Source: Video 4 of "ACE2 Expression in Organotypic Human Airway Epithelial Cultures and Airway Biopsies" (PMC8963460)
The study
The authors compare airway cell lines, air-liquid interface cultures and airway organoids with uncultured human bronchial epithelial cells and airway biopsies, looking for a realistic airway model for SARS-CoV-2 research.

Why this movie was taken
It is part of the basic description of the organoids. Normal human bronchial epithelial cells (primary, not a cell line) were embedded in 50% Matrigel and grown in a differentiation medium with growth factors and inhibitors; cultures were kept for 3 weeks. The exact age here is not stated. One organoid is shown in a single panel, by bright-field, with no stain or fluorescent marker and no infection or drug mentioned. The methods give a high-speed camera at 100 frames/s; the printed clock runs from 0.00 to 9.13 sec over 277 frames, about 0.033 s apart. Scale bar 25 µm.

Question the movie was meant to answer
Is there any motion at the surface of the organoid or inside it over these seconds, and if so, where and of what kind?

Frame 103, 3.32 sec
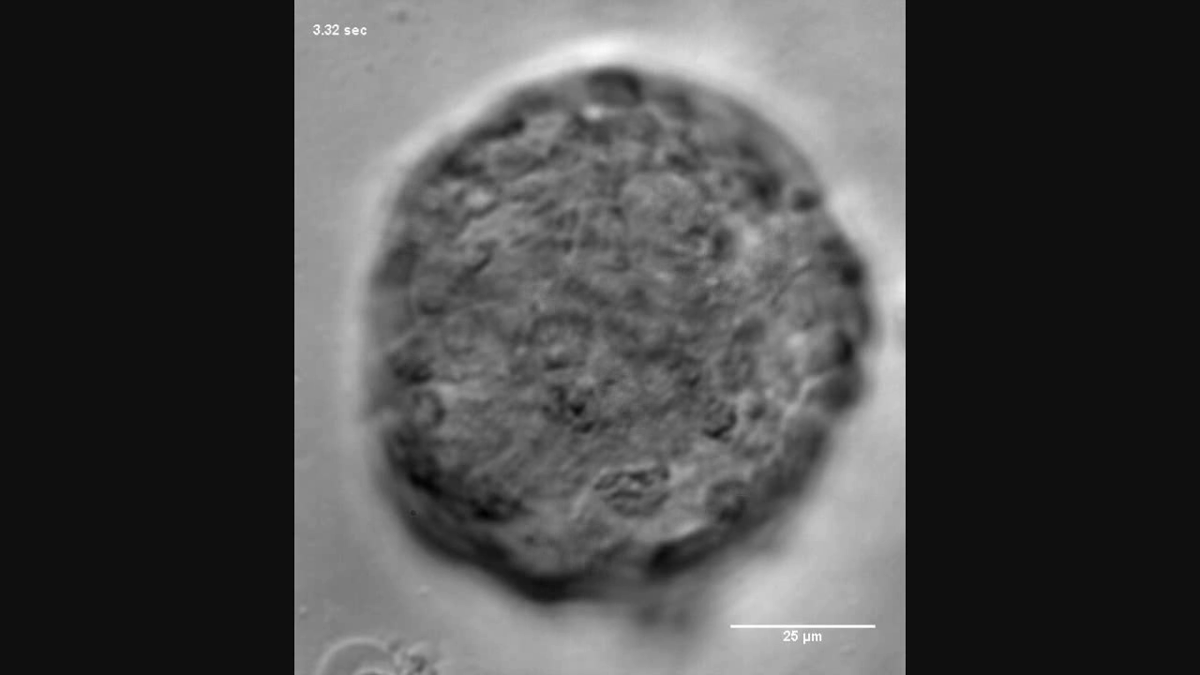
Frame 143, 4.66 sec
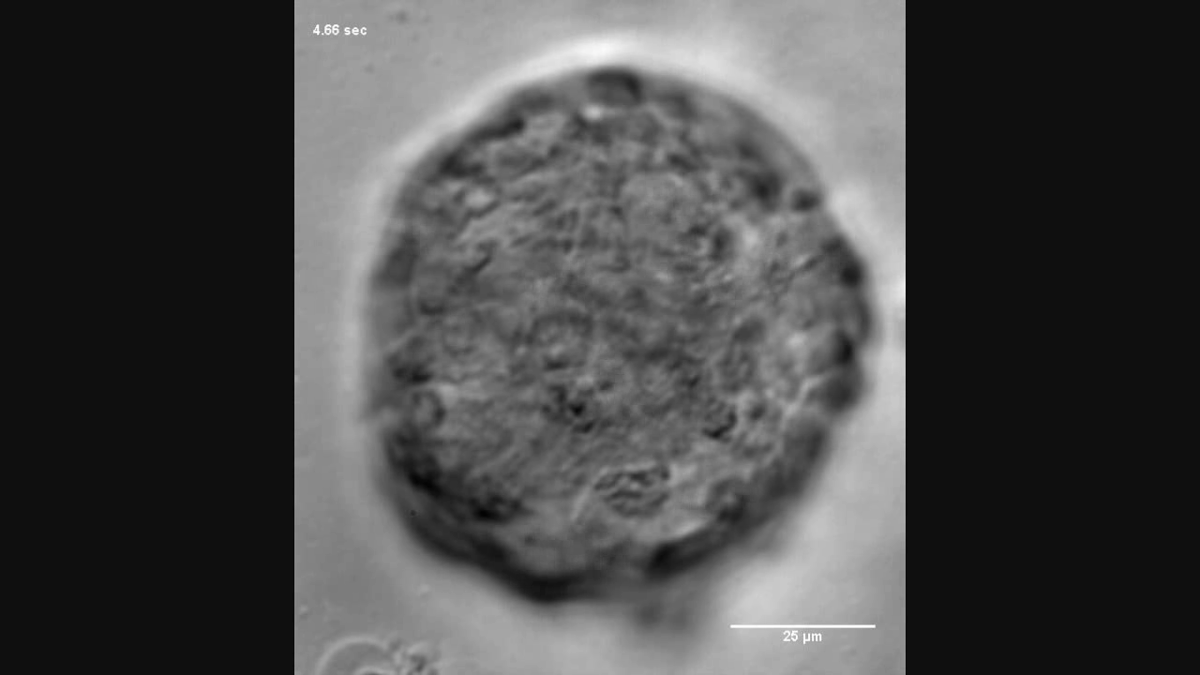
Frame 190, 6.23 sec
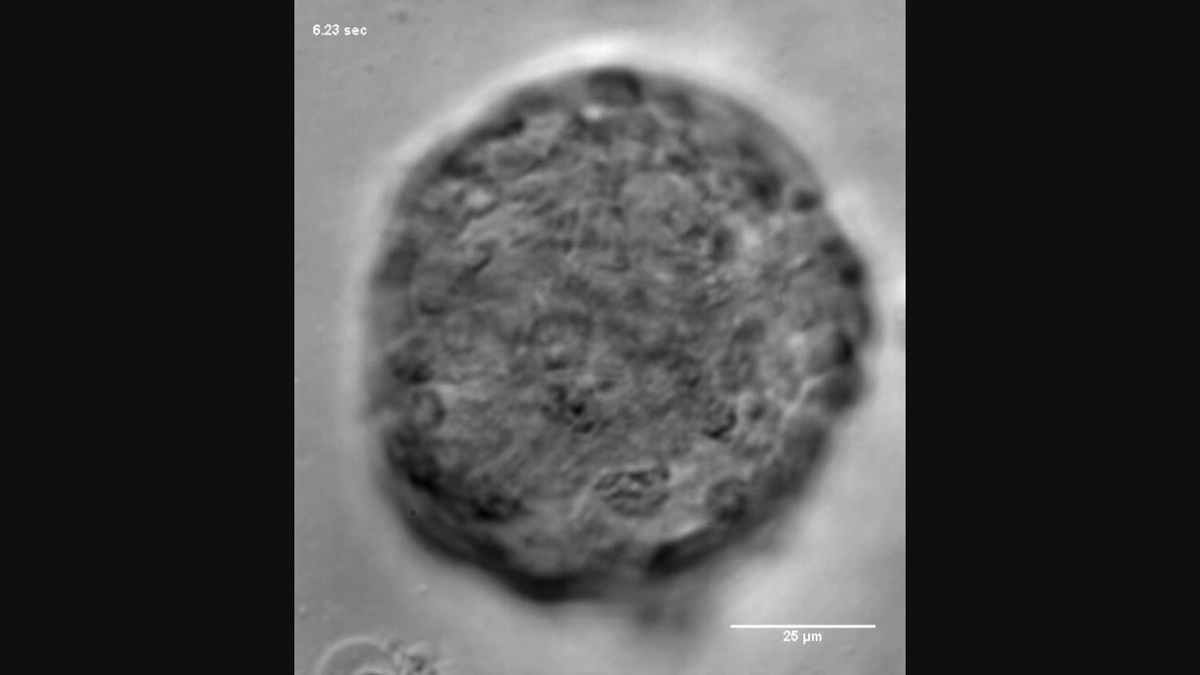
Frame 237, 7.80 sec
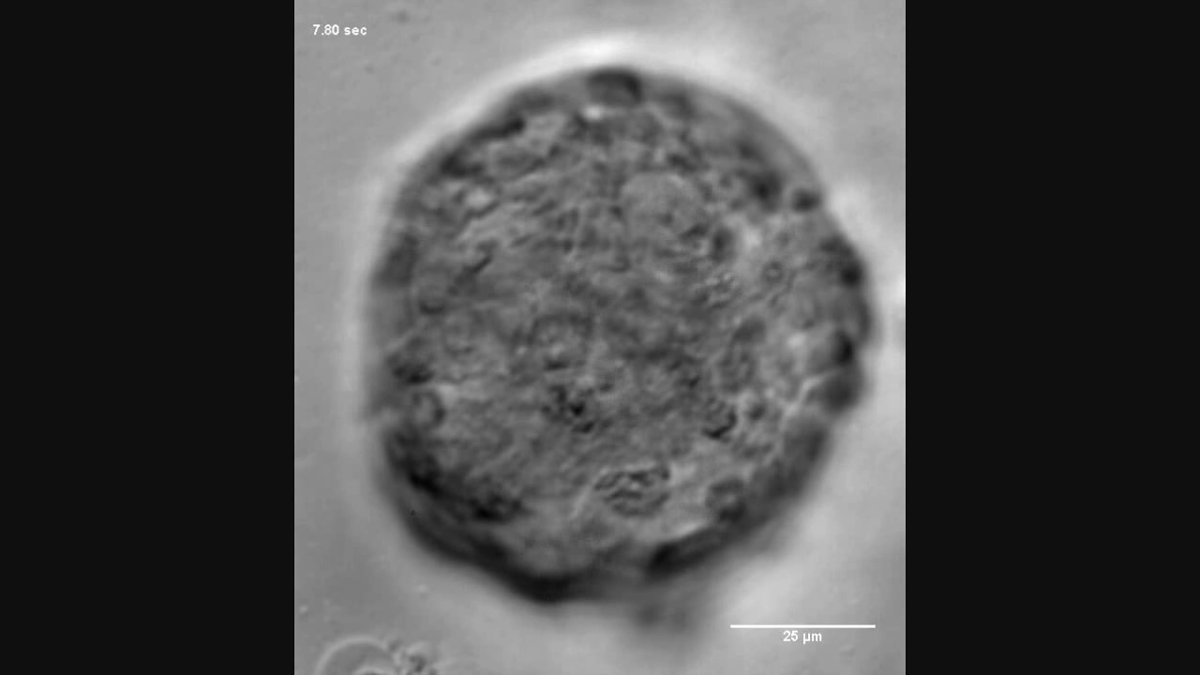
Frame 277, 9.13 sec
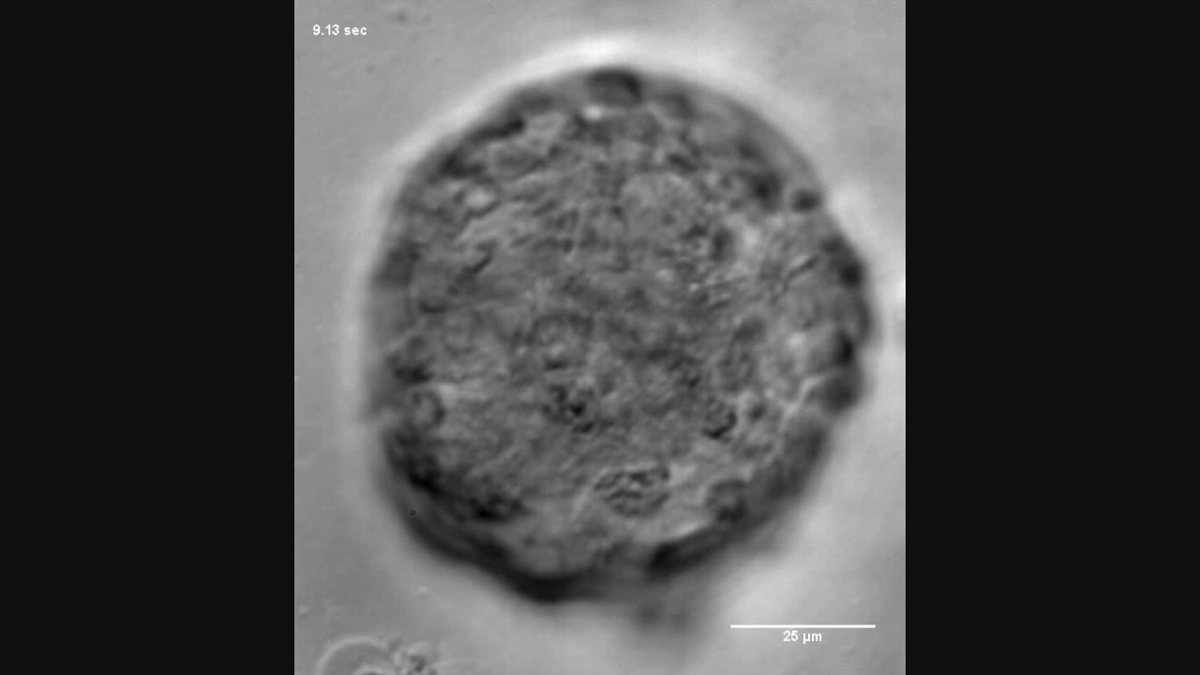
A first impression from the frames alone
Fine lines open into a star and a small ring, then return to a slanted line. Seen: a ring about 3–4 µm across is distinct at frame 237 and again in the same place at frame 245, about one beat later. Star-like dark lines radiate from that spot around frames 253–277, while at other times the same area holds a slanted line. Earlier sheets mostly show lines or squiggles there, and the ring is clearest late. Inference: this may be a tuft seen nearly end-on whose cilia splay in several directions and close again, which would suggest poorly aligned basal bodies within one cell. Alternatively, a mucus knot may be held by several ciliary tips and lifted through focus each beat. The repeat at frame 245 argues against passing debris. The late prominence of the ring could mean that the tuft's posture or load changes slowly over seconds.

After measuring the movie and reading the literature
Ring flickers over a steady dark spot
In one patch of beating cilia on a lung organoid, a dark spot that is always there looks like a ring from time to time; this happens from the start of the nine-second movie and not only late, and what causes it cannot be settled from this unstained film.

What cannot be said comes first. The cause of the ring is not settled. A test for a single ciliary line sweeping across the spot came out without a clear result, and depth, mucus and basal-body alignment need focus steps and labels this movie lacks.

What is seen is firmer. In one ciliated patch near the right edge of one organoid, a ring about 3 µm wide is clear at frames 234-237 and 242-245, with slanted or star-like lines around it at other times. It is not confined to the end. It is visible at frames 7, 35 and 42, and a closed-ring rule finds 20 events split 8/4/8 between the thirds. The average ring early and late is nearly identical (r=0.978). It does not appear on every beat: 20 events compare with about 36 cycles. Its contrast varies about eight times more than still spots and peaks at 4.15 Hz. Mild waxing and waning is real, and the last 50 frames are a strong stretch, though chosen after the fact. So the claim that the ring is a late change fails, while recurrence holds.

A dark disc occupies the spot in 274 of 274 frames with steady contrast. The ring is this disc with a brighter centre. The leading reading, about 45%, is that ciliary lines brighten the centre of a nearly still body. Supporting this, the ring difference image is a bright core beside a slanted dark stripe, and directional change dominates in 13 of 20 events. Against it, the core is elongated in only 10 of 20, the annulus darkens overall in 18 of 20, and the disc wobbles by 0.09 µm near beat rate. Those results leave room for a granule carried by cilia, or one splaying tuft.

The search found no such spot in Videos 2 and 3 (0 of 2), which lack an obvious face-on patch. The paper reports beating cilia only. Its stained organoids show splayed tufts and round bodies beside cilia, so each reading is plausible, and none is identified. The nearest independent paper opened, on nasal spheroids, measures beat pattern and rate; variable basal-body orientation in young mouse cells is known.

Every live reading is an instance of ordinary ciliary activity. The result mainly corrects the timing: an intermittent look of one steady spot, present from the start.

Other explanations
(1) Knot or granule held by cilia and moved slightly, or through focus: about 25%. For: annulus darkens while core brightens in 18 of 20 events; small centroid wobble at beat rate. Against: disc contrast stays within SD 2.2 of 17; core and annulus correlate only -0.18; variation not unusually radial. (2) One end-on tuft splaying and closing: about 20%. For: several line directions, local rates differing across the patch on the map, roughly 2.5-5 Hz, stained tufts in this paper do splay. Against: the disc never disperses; cell borders are not visible, so lines may belong to several cells. Poor basal-body alignment is an extra step with no test here. (3) Noise, compression or other: about 10%; recurrence at 4.15 Hz and SD eight-fold over still spots argue against pure noise. (4) Slow change of posture or load: modest slow modulation exists, no trend and events 8/4/8; neighbouring tufts drifting in and out of step is possible and untested.

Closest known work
PMC8963460 (opened): the same movie, described only as beating cilia. Nearest independent paper PMC5364668 (opened): human nasal spheroids with outward cilia, beat pattern and rate at 200 frames/s; same kind of preparation, no ring or end-on spot in passages read. PMC10933483 (opened): in mouse tracheal cells basal-body orientation fluctuates early and becomes aligned later; bears on rival 2 but uses labels. PMC11714201 (opened): apical-out airway organoids with automatic beating measure, no ring in passages read. PMC3555780: abstract only. Left as new: only the intermittent ring look of one spot, cause unknown.

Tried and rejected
Correlation to frame 237 favours late frames by construction. Phase sorting on the neighbouring tuft showed little ring (phase locking 0.23); sorting on the spot itself is circular for existence. Template score alone is not specific: one of nine control positions (690, 290) reached 0.79. Ring versus slanted line: r=-0.35 at zero lag, weak. Lagged search for a line sweeping across the spot: none clear. My earlier draft called the ring an overlay artefact at 70%; the event-by-event test did not bear that confidence. First close view was the wrong patch.

